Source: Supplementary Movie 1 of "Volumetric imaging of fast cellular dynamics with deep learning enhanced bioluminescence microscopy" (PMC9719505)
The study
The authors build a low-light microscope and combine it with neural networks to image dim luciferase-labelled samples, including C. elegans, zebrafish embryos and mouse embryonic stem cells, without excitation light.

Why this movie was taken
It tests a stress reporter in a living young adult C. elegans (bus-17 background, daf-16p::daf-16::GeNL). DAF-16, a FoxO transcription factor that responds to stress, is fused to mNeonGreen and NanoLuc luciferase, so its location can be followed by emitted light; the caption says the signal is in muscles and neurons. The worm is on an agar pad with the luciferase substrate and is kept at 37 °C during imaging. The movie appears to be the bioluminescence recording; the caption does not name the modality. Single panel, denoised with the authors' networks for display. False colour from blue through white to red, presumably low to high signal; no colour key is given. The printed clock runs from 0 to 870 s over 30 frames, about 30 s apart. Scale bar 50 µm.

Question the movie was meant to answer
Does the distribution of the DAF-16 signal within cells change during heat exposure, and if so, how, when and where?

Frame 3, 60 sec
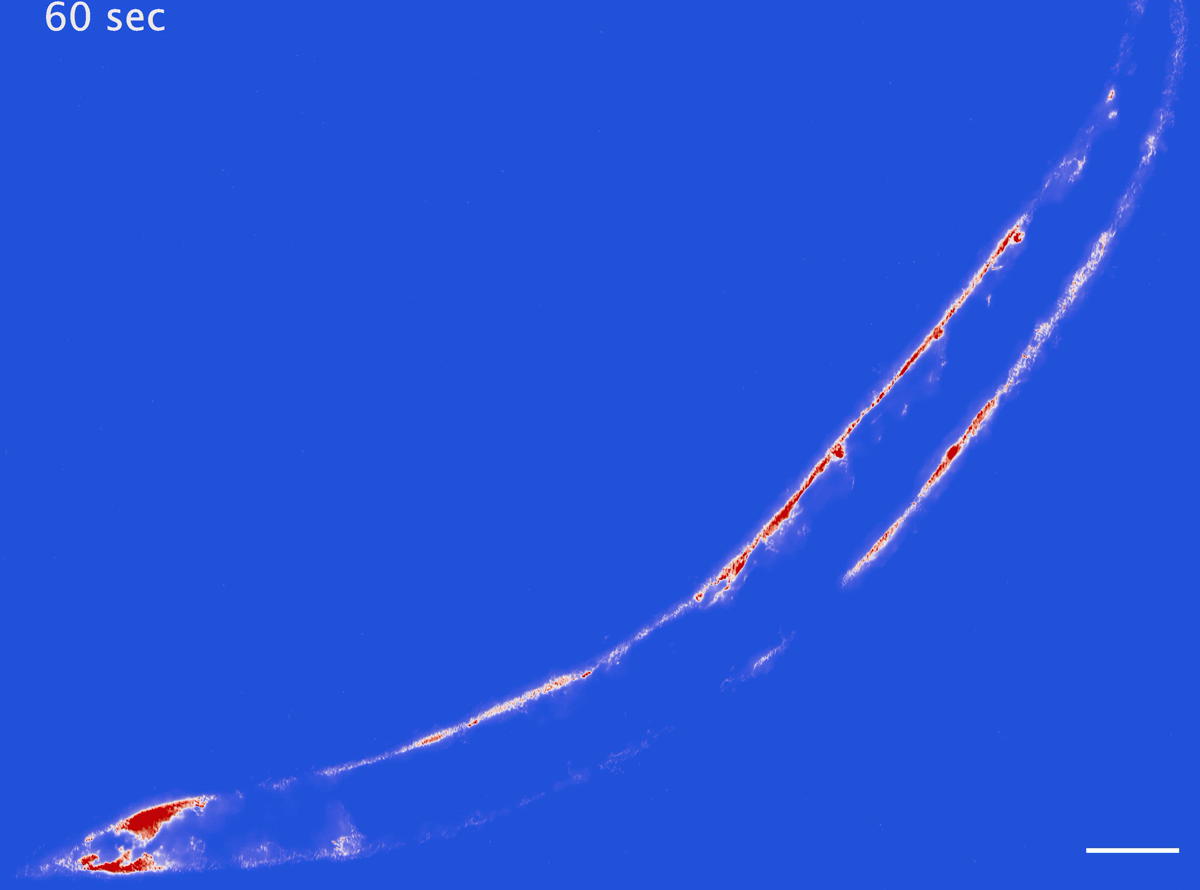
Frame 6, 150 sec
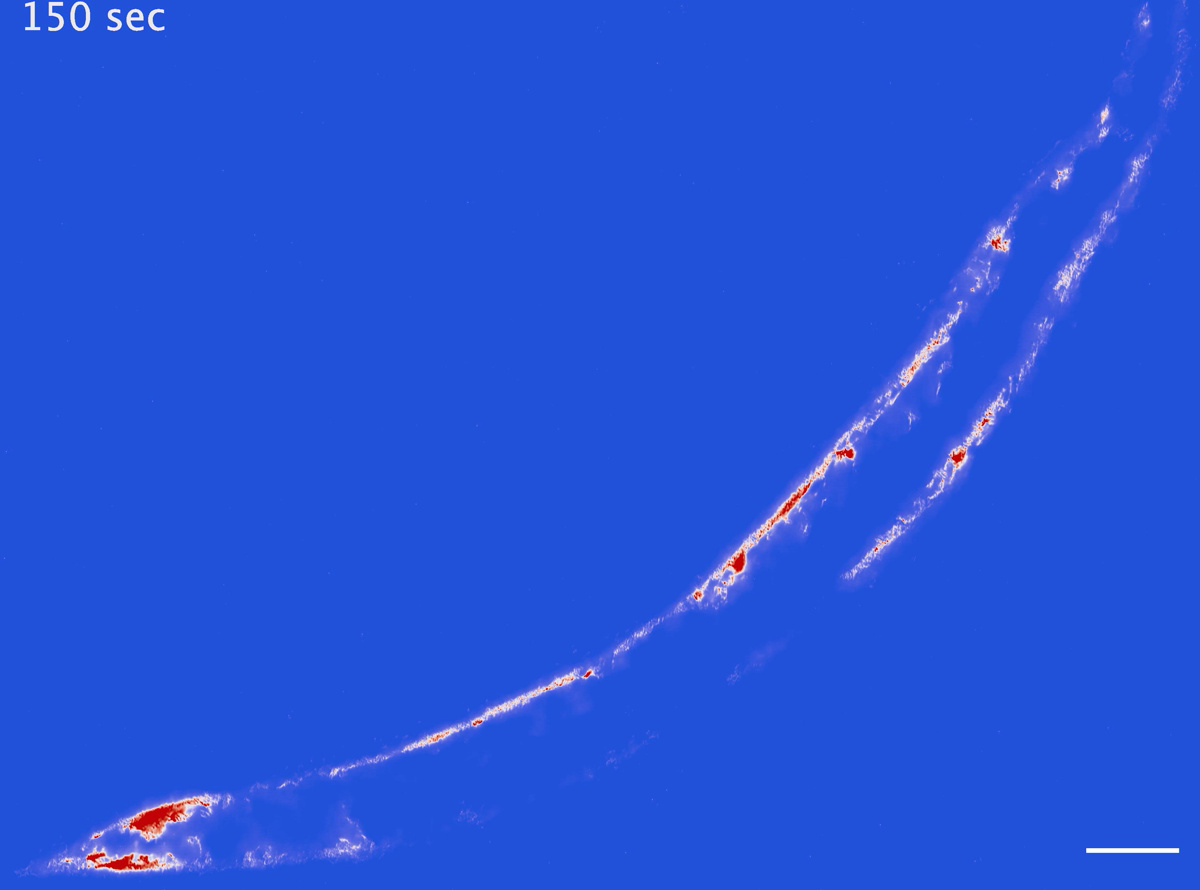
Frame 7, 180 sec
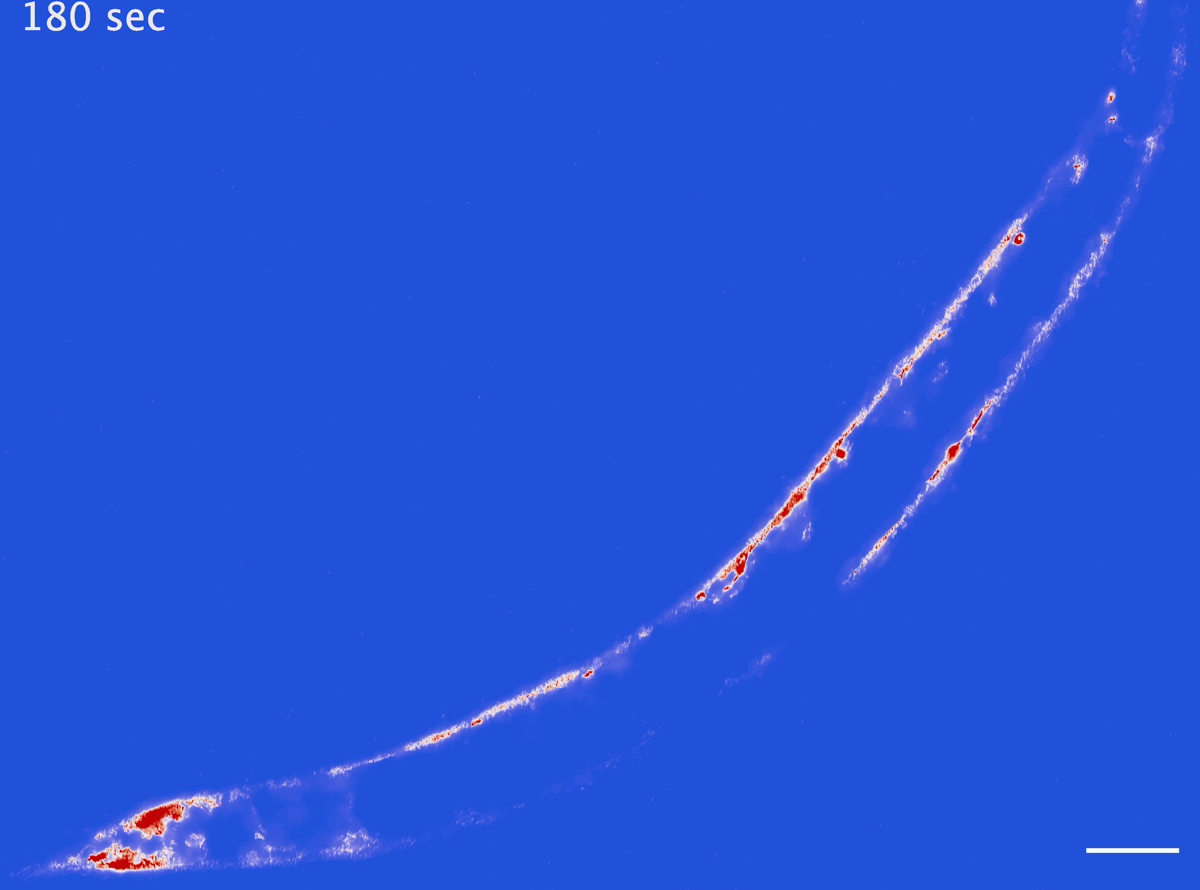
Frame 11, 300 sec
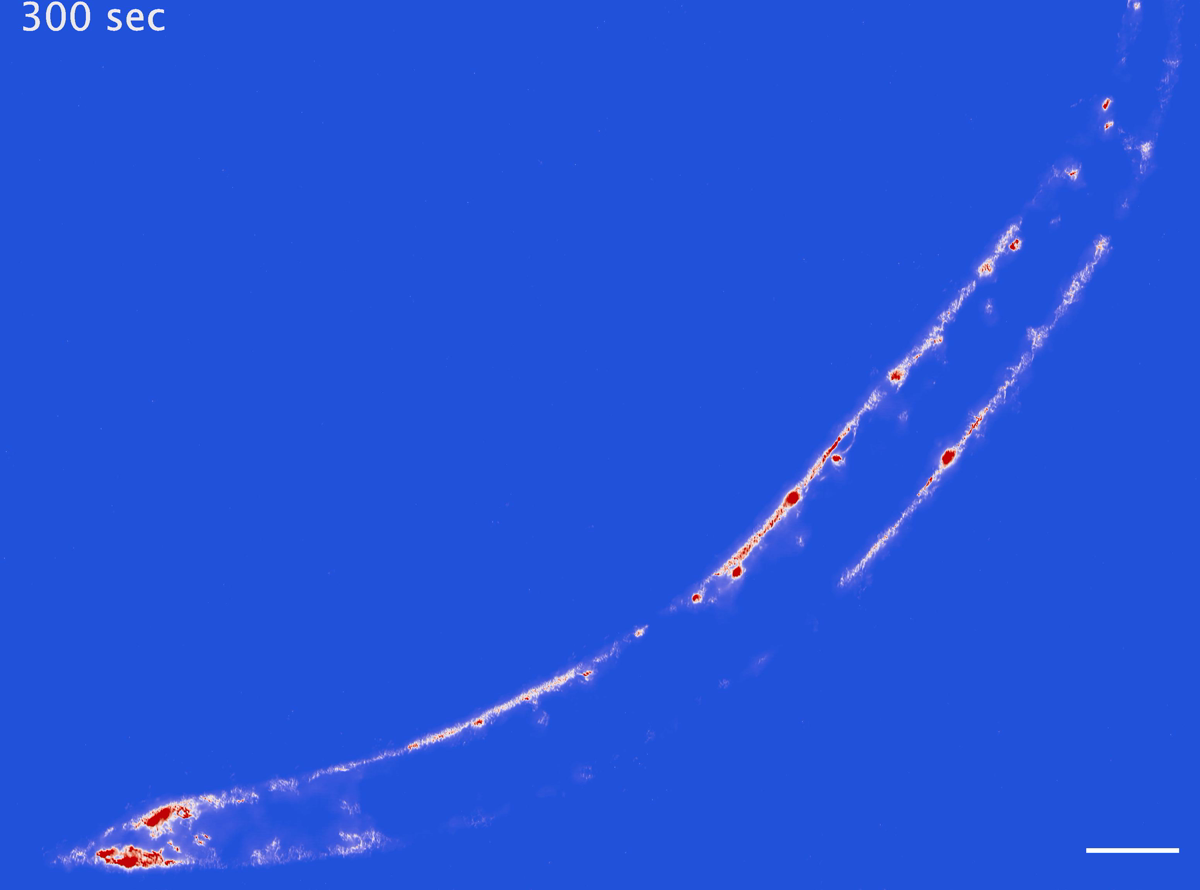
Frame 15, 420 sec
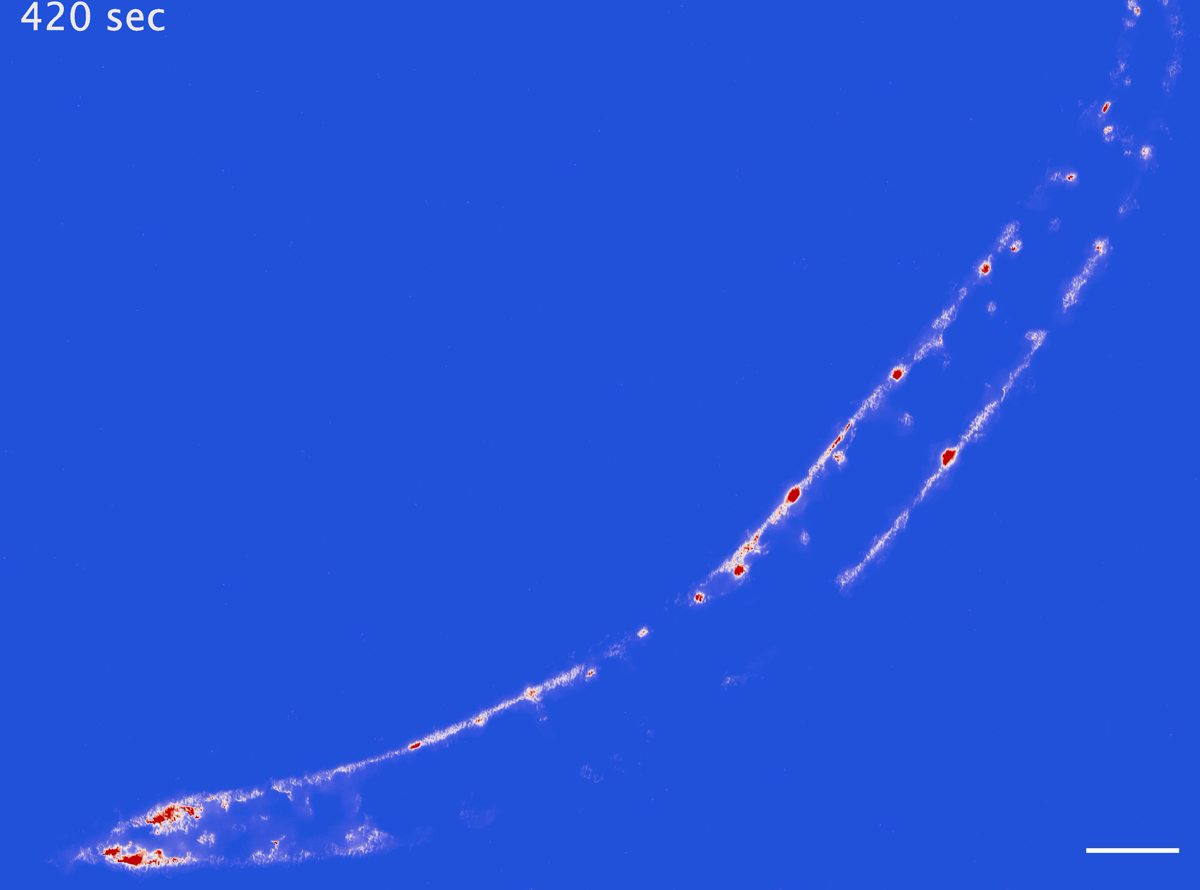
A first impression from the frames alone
Nucleus-like bodies come and go in three successive sets, and late bodies replace inner-face spots at a similar tailward offset. Frames: inner-face spots stand out from about 60 to 300 s, on-line ovals from about 240 s, and late bodies from about 540-660 s. The ovals narrow while the late bodies gain cores. In at least three cases the fading inner spot and its late replacement lie roughly 10-17 µm apart, each offset mainly along the body toward the tail with a small shift outward. Inference: unrelated cell-by-cell import would not be expected to give such matched offsets. A slow roll or focus sweep could pass from one muscle row, or one quadrant, to its staggered partner. Alternatively, homologous cells in the two rows may have different import clocks, or DAF-16 may leave one set as the other fills. The choice matters because it decides whether the apparent staggered response is physiology or geometry.

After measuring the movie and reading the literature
Glowing nuclei fade and appear in heated worm
In one heated worm some nucleus-like spots fade while others appear along the body-wall muscle, but their matched spacing is what regular rows of muscle cells give anyway, and the movie cannot settle whether changing focus or a true difference in timing lies behind the swap.

Heat drives DAF-16 from cytoplasm into nuclei, the result this movie illustrates. The first reader saw nuclei arriving in three sets, with late bodies replacing early ones at a matched offset. The cause cannot be tested here: there is no z-stack, focus record, raw data or constant nuclear marker, and this is one worm.

The sets are present. Inner bodies A1-A5 lose half their contrast at frames 14-24. Upper ovals mature by frames 8-10 and persist. Ten late bodies reach half contrast at frames 12-23. Replacement is less regular than claimed: 3 of 5 inner bodies have a late neighbour 9-15 µm tailward, 2 have none, and another measurement gives 4-17 µm. One tail swap is sideways.

The matched offset says little. Most spacings within sets are 66-85 µm, as for regular rows of cells, and muscle quadrants have two rows. Three matches are unlikely for random positions (p = 0.003) but not for a lattice (p = 0.05). A repeated offset follows from such rows whichever mechanism lights them.

I expected refocusing to show as blur. It mostly did not: only 1 of 11 fading bodies clearly broadened. Nine of 10 late bodies sharpened, but 4 of 4 persistent ovals did too, and import predicts sharpening. Light budgets are mixed. Cell-scale light rose at 3 of 10 late bodies while the frame fell to 0.42, but those three are posterior and their boxes overlap. None of the three upper-midbody late bodies gained light. Eight of 8 bodies A0-A7 lost more local light than 4 ovals.

Other signs favour geometry: head structures are exchanged, frame 6 shows a transient shift or defocus, and the lens has 1.25 aperture. A large roll is unlikely because nuclei barely move sideways; a small one is not excluded.

I therefore put refocusing or settling at about 50%, different row timing at 22%, substrate loss with display clipping at 18%, and exit from one set as another fills at 7%. Exit lacks support: the band beside the fading bodies does not brighten, although clipping could hide this.

The paper plots only an average ratio in Fig. 2d. No opened paper reports row timing. The descriptive swap is unreported, but it should not be read as physiology without repeated z-stacks and a nuclear marker.

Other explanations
1. Rows import DAF-16 at different times, about 22%. Missing test: nuclear marker or z-stack. For: L1-L3 gain cores while their wider area dims; narrowing is expected. Against: does not explain loss of the inner bodies, or the 3 of 10 posterior cases with rising cell-scale light.

2. Substrate loss and display threshold, with steady import, about 18%. For: displayed light falls threefold over the movie; fading bodies shrink or hold width rather than blur in 10 of 11. Against: inner bodies lose more than persistent ovals do; cannot alone raise late cores.

3. DAF-16 leaves one set as the next fills, about 7%. For: anticorrelation and fading without blur. Against: anticorrelation is not pair-specific; the band beside fading bodies does not brighten; 2 of 5 inner bodies have no successor. Not excluded, because faint cytoplasm may be clipped.

4. Denoiser invention, about 3%. For: displayed data are CARE output. Against: bodies stay at fixed places over many frames.

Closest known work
Nearest, opened: PMC9719505 (source). Same worm line, heat and import; reports only an average ratio. Left as new: the descriptive successive sets in one worm, with cause unknown.
PMC3441721 (opened, passages): DAF-16::GFP under heat shock, head hypodermis scored every 5-30 min; sir-2.4 loss affects tissues differently. Same: heat-driven entry over minutes. Different: no muscle rows.
PMC9941123 (opened, passages): nuclear DAF-16 by tissue, including muscle, under dietary restriction over hours. Different stress and no rows.
PMC3793928 (opened, passages): two rows of muscle cells per quadrant; not about DAF-16.
PMC10014066 (not opened, abstract): tbc-2 alters heat-induced DAF-16 localization.
Searches in checks gave no row-by-row timing; absence is limited to these searches of open papers.

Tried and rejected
Blurring as evidence of refocus: my first reading from selected bodies (A2, A10, L6, L10) did not hold when all were counted (1 of 11 faders broaden; persistent ovals narrow like late bodies). Cell-scale light gain also failed to generalise (3 of 10, none in the upper midbody). A roll suggested by rough tracks was rejected with filtered tracking. A first tracking script failed. Ring/core ratios are contaminated by the bright band. Matched offset was uninformative against a regular lattice.

